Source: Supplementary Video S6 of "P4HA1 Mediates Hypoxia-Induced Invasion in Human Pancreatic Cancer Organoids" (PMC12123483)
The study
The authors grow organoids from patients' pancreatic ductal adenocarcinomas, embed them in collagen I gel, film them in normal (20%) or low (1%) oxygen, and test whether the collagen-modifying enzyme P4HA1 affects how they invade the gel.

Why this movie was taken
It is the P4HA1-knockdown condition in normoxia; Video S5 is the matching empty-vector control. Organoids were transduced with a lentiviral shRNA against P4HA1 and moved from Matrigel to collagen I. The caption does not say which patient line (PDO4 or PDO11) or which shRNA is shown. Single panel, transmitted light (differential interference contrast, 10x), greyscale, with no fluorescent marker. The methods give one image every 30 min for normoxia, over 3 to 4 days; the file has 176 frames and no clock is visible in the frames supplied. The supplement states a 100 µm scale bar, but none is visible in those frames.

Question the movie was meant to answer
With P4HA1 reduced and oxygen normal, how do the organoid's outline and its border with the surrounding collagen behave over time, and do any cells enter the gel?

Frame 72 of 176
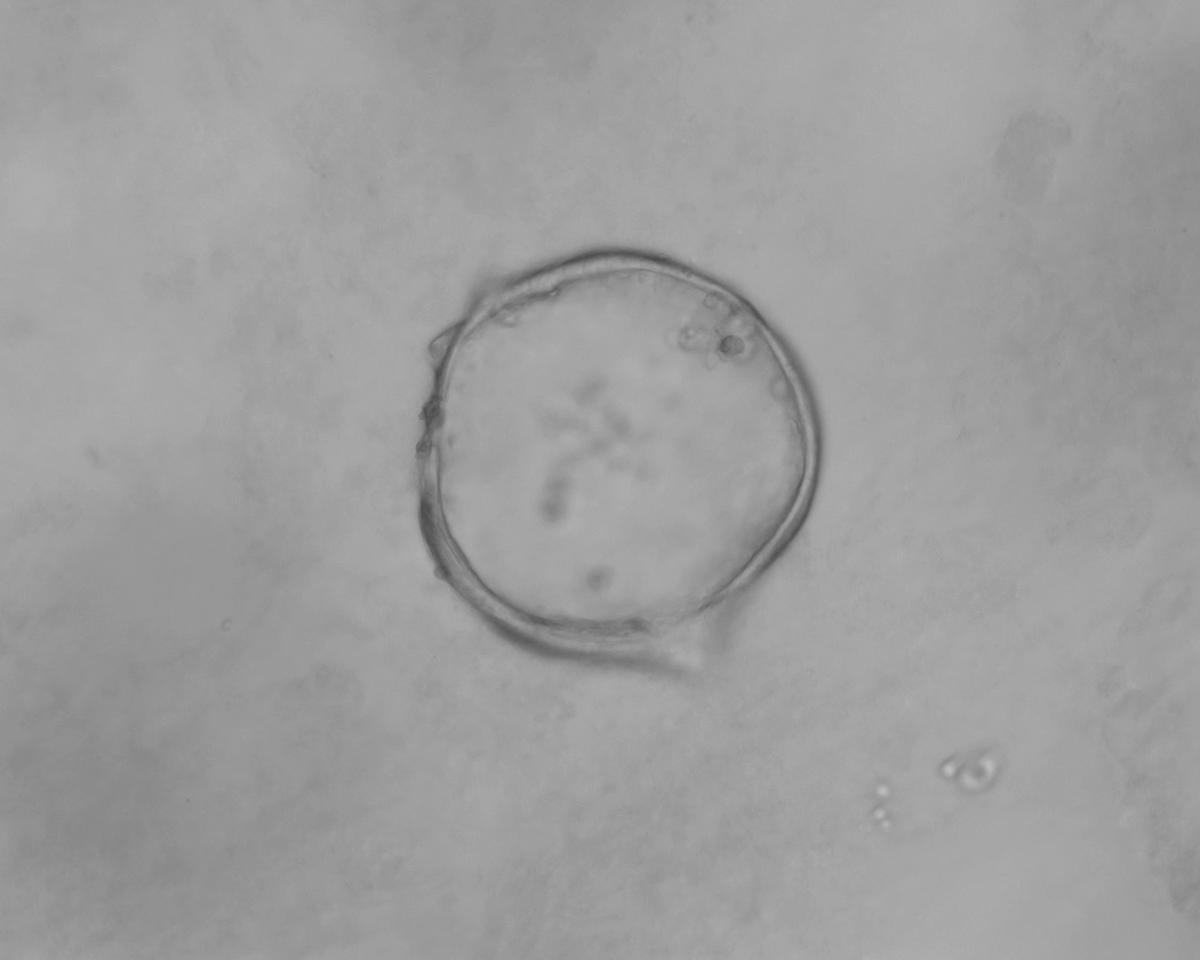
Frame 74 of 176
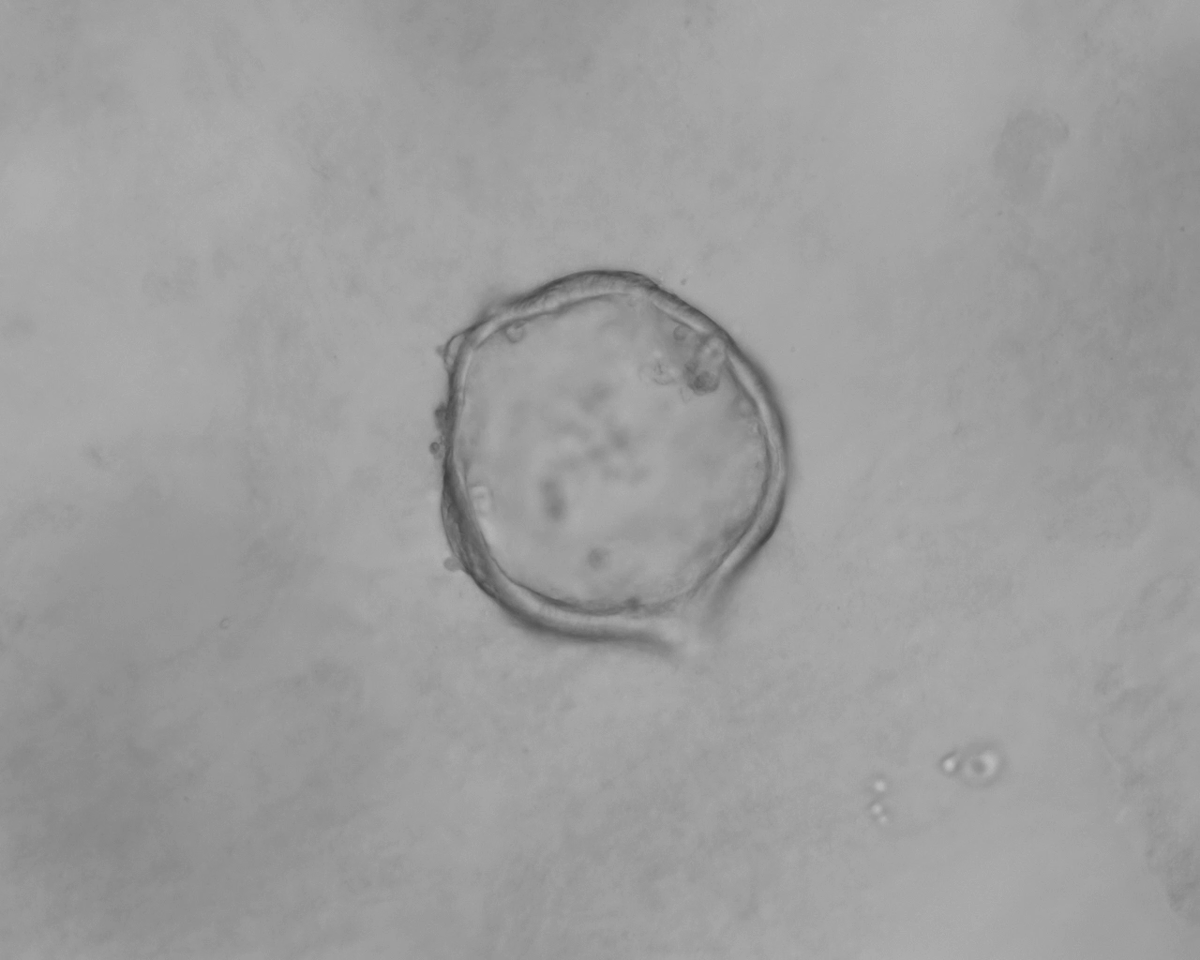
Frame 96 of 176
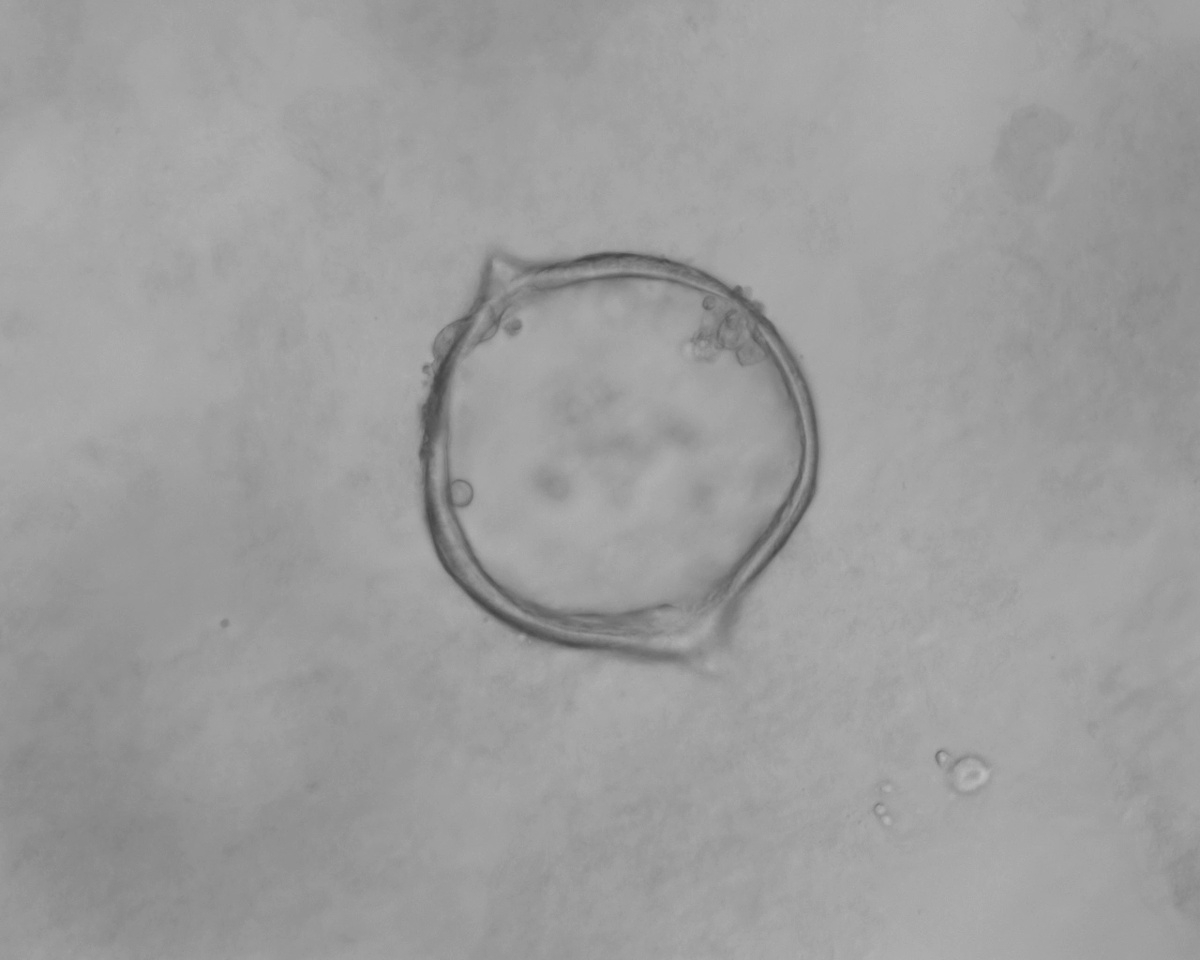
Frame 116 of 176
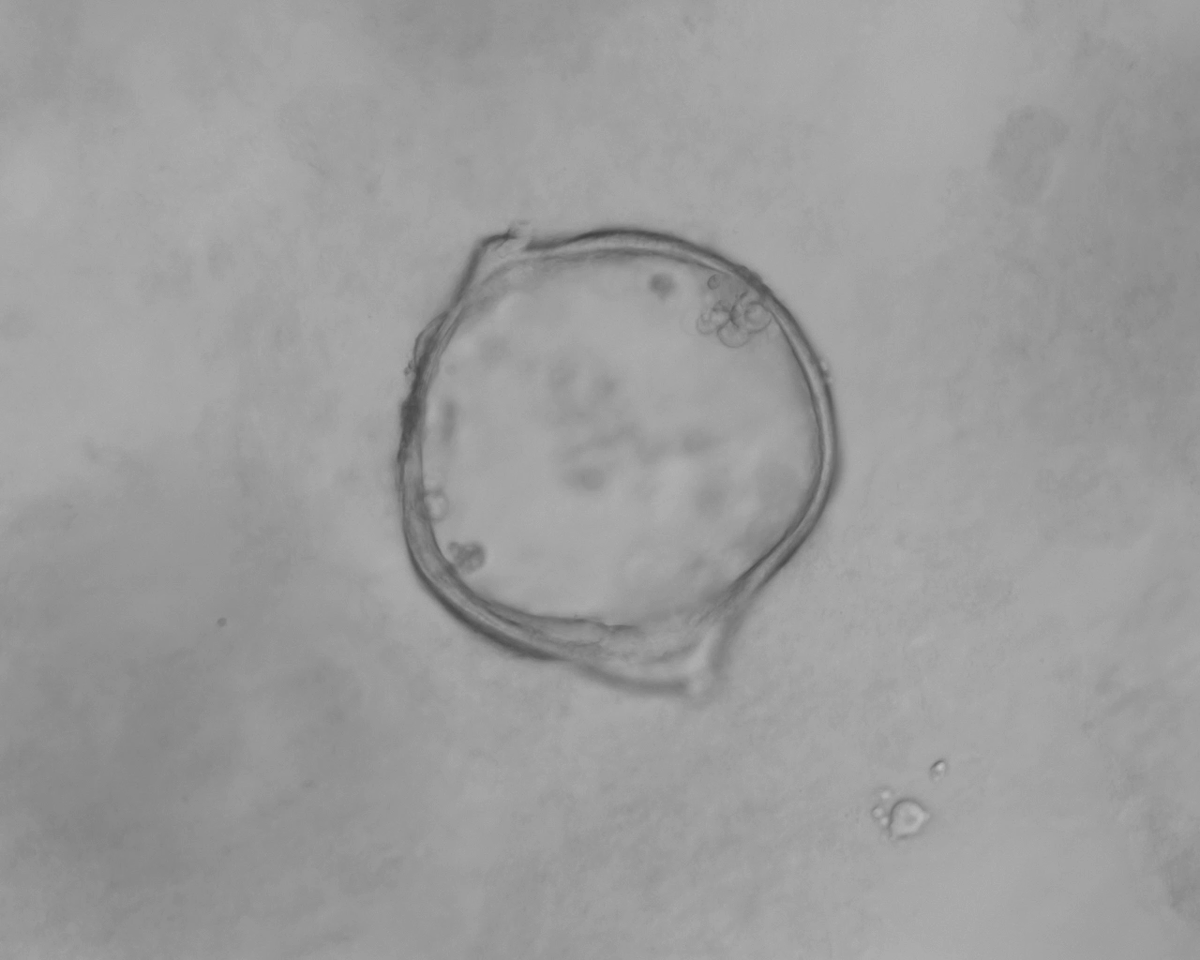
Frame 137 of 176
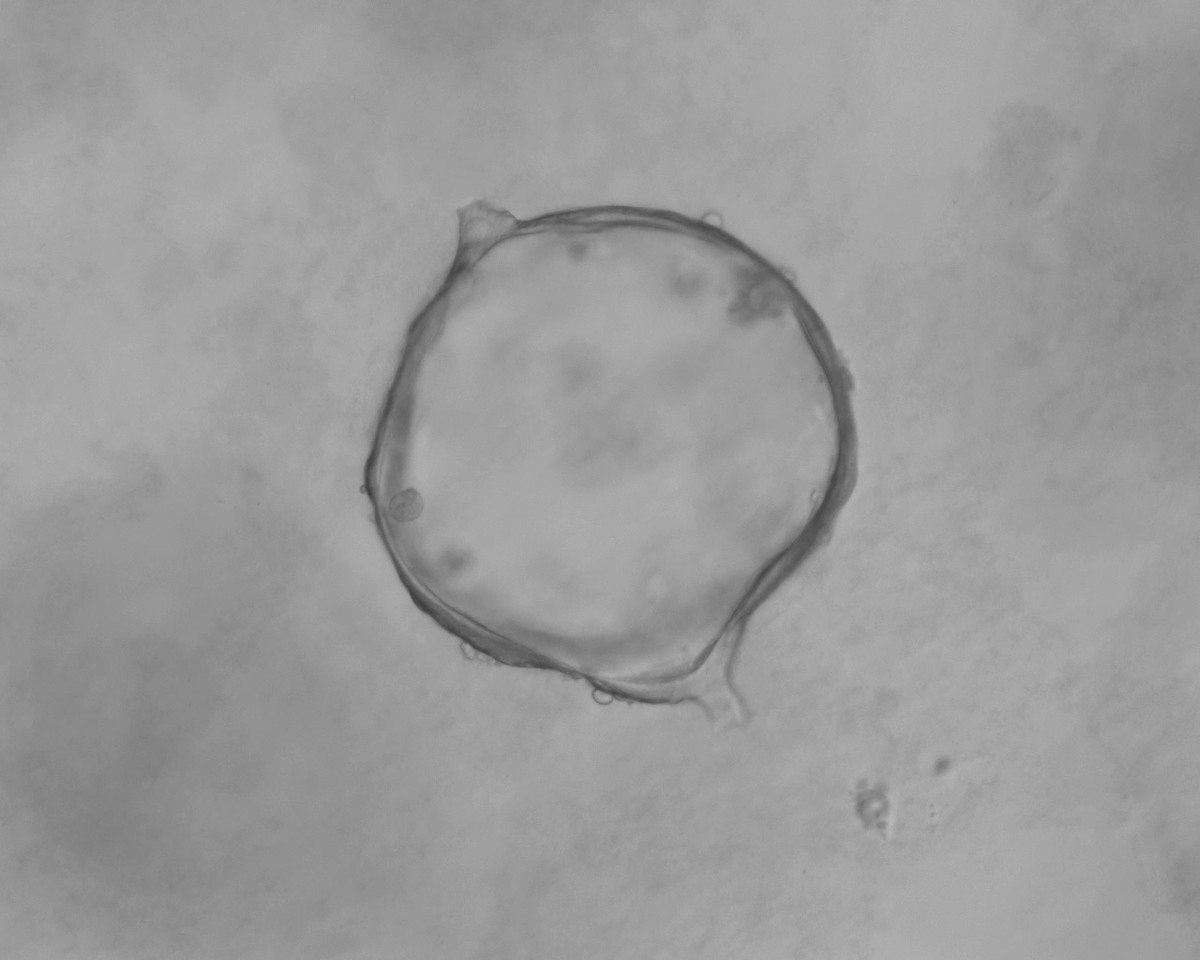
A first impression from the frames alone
Isolated cell and lower right projection converge. Frames show: the isolated cell first moves away from the organoid (about frames 26-61). It turns back after the lower right tip has appeared and then travels toward it for most of the remaining film. The gap between cell and tip shrinks from nearly one cyst diameter (frame 61) to about a third of one (frame 176). The cell's migration and the projection's outward displacement both contribute, while the small body beside the cell stays put, so this is not field drift. The projection points roughly at the cell throughout. Established knowledge: contractile cells and organoids in collagen can align fibres between them and guide each other's movement. Inference: a taut collagen bridge or a diffusible cue may guide both. If so, an outside neighbour, rather than the knockdown state alone, could decide where this organoid protrudes. Chance is a serious alternative with only one pair.

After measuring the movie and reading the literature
Lone cell turns back, nears invading tip
In one movie, a lone cell beside a pancreatic cancer organoid wandered off, turned round and went back close to debris at its old position, which helped bring it near a cell crawling out of the organoid; with one pair, the movie gives no good evidence that the two steer each other.

The decisive tests (collagen imaging, a depth stack, many pairs) cannot be run on this file, so what follows concerns one cell and one tip. Their coming together is real; the suggestion that they guide each other is not supported.

The gap falls from 326 px at frame 61 to 88 px at 176, with cell and tip supplying about half each (118 and 120 px). Background patches and a shed body move far less, so this is not drift. About 22 px is probably optical: at frame 137 the focus jumps and the blurred tip comes into view.

The same jump suggests different depths: the tip sharpens while the cell turns into a dark blur. Against this, both were fairly sharp at frame 56, and the edge score never ranks the tip above the cell afterwards. The distance in depth is unknown.

The cell's largest movement did not aim at the tip. It had left debris at frames 12-16, gone about 100 px away and paused; between 96 and 120 it returned to within a few pixels, 1 degree off the debris and 51 degrees off the tip. The return leg lies about 9 px from the outbound route, against 31 px for randomly turned legs (p = 0.024, post hoc). Isolated epithelial cells on patterned surfaces do this along their own footprints (PMC8257581). A footprint here is untested, and plain wandering fits too.

Some measurements point the other way. At 61-96, at 145-176 and over 61-176 as a whole, the heading is closer to the tip than to the debris. Over 61-176 the rotation test gives 4%, and one random-walk test 0.4%. The window was chosen after the fact, however; the whole movie gives 12%, frames 120-176 give 14%, and a random walk with early steps 7%.

The projection appears about 42 degrees off the cell (by eye), and becomes a single elongated cell left on a thin thread as the cyst shrinks. The paper counts such cells as invasion. A second projection forms at the upper left with no visible neighbour.

Convergence is clear in 0 of 5 other movies, but only two have a usable neighbour: S4, where the protrusion points elsewhere, and S5, which is ambiguous. The paper's figure for this experiment, Supplementary Fig S4, shows no neighbour analysis, nor did the text read.

Independent movement is the best account, about 80%; mutual guidance about 12%. Scoring protrusion angle against neighbours in many organoids, with collagen imaged, would decide it.

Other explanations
(a) Mutual guidance by aligned collagen or a diffusible cue, about 12%. For: net 61-176 displacement 15 deg off the tip, rotation p = 0.043; random walk p = 0.004 with whole-track steps, though that also counts the tip's own advance and any walk seldom ends near one point; the leading cell bends toward the neighbour at 150-176. Against: start frame chosen after seeing the result; whole movie p = 0.12, 120-176 p = 0.14, early-step random walk p = 0.07; the largest movement follows the debris; probable depth difference; 0 of 5 other movies close clearly, only 2 of them informative.
(b) Gel pulled in by the organoid, about 5% as main cause. For: the shed body shifts about 8-11 px late, as the cyst shrinks after frame 170. Against: far less than the cell's movement, and the main return (96-120) happens while the cyst grows from 460 to 504 px.
(c) Plain wandering without track memory: compatible with everything measured; included above at about 35%.
(d) Stage drift or refocus as the whole effect, under 2%: excluded by the fixed references; accounts for about 22 px at 136->137.

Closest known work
Nearest opened besides the source: PMC8257581 (passages). Isolated MDCK cells leave long-lived footprints, reverse at the edge of visited ground and run back over it. Same: out, reverse and back near the same route. Differs: 1D/2D fibronectin patterns, many cells, footprint tested by experiment. What is left as new here is only one similar-looking track, beside an organoid in 3D collagen, with no footprint test.
PMC12123483, the source (opened, passages): invasion scoring only.
Not opened, search abstracts only: PMC10760762 (leader cells protrude along aligned collagen; related to rival a), PMC4499882 (tension at the front of cohorts in 3D collagen), PMC10104894 (human PDAC organoid invasion).
My search for long-range collagen lines between acini returned no direct test; that such work exists is from memory and only a lead.

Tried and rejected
Drift as the cause: rejected by the shed body and background patches; a first drift run failed on a library argument. Random-walk end point as proof of guidance: rejected, since p runs from 0.07 to 0.004 with the step pool and the start is post hoc. Edge sharpness alone as proof of depth: inconclusive, since the tip does not exceed the cell after refocus. S5 as a clean replicate: looked at closely, does not close steadily. Several turns as the cell's habit before the tip appeared: not claimed, as only one clear turn (frame 12) precedes it. No scale bar here, so no micrometres.

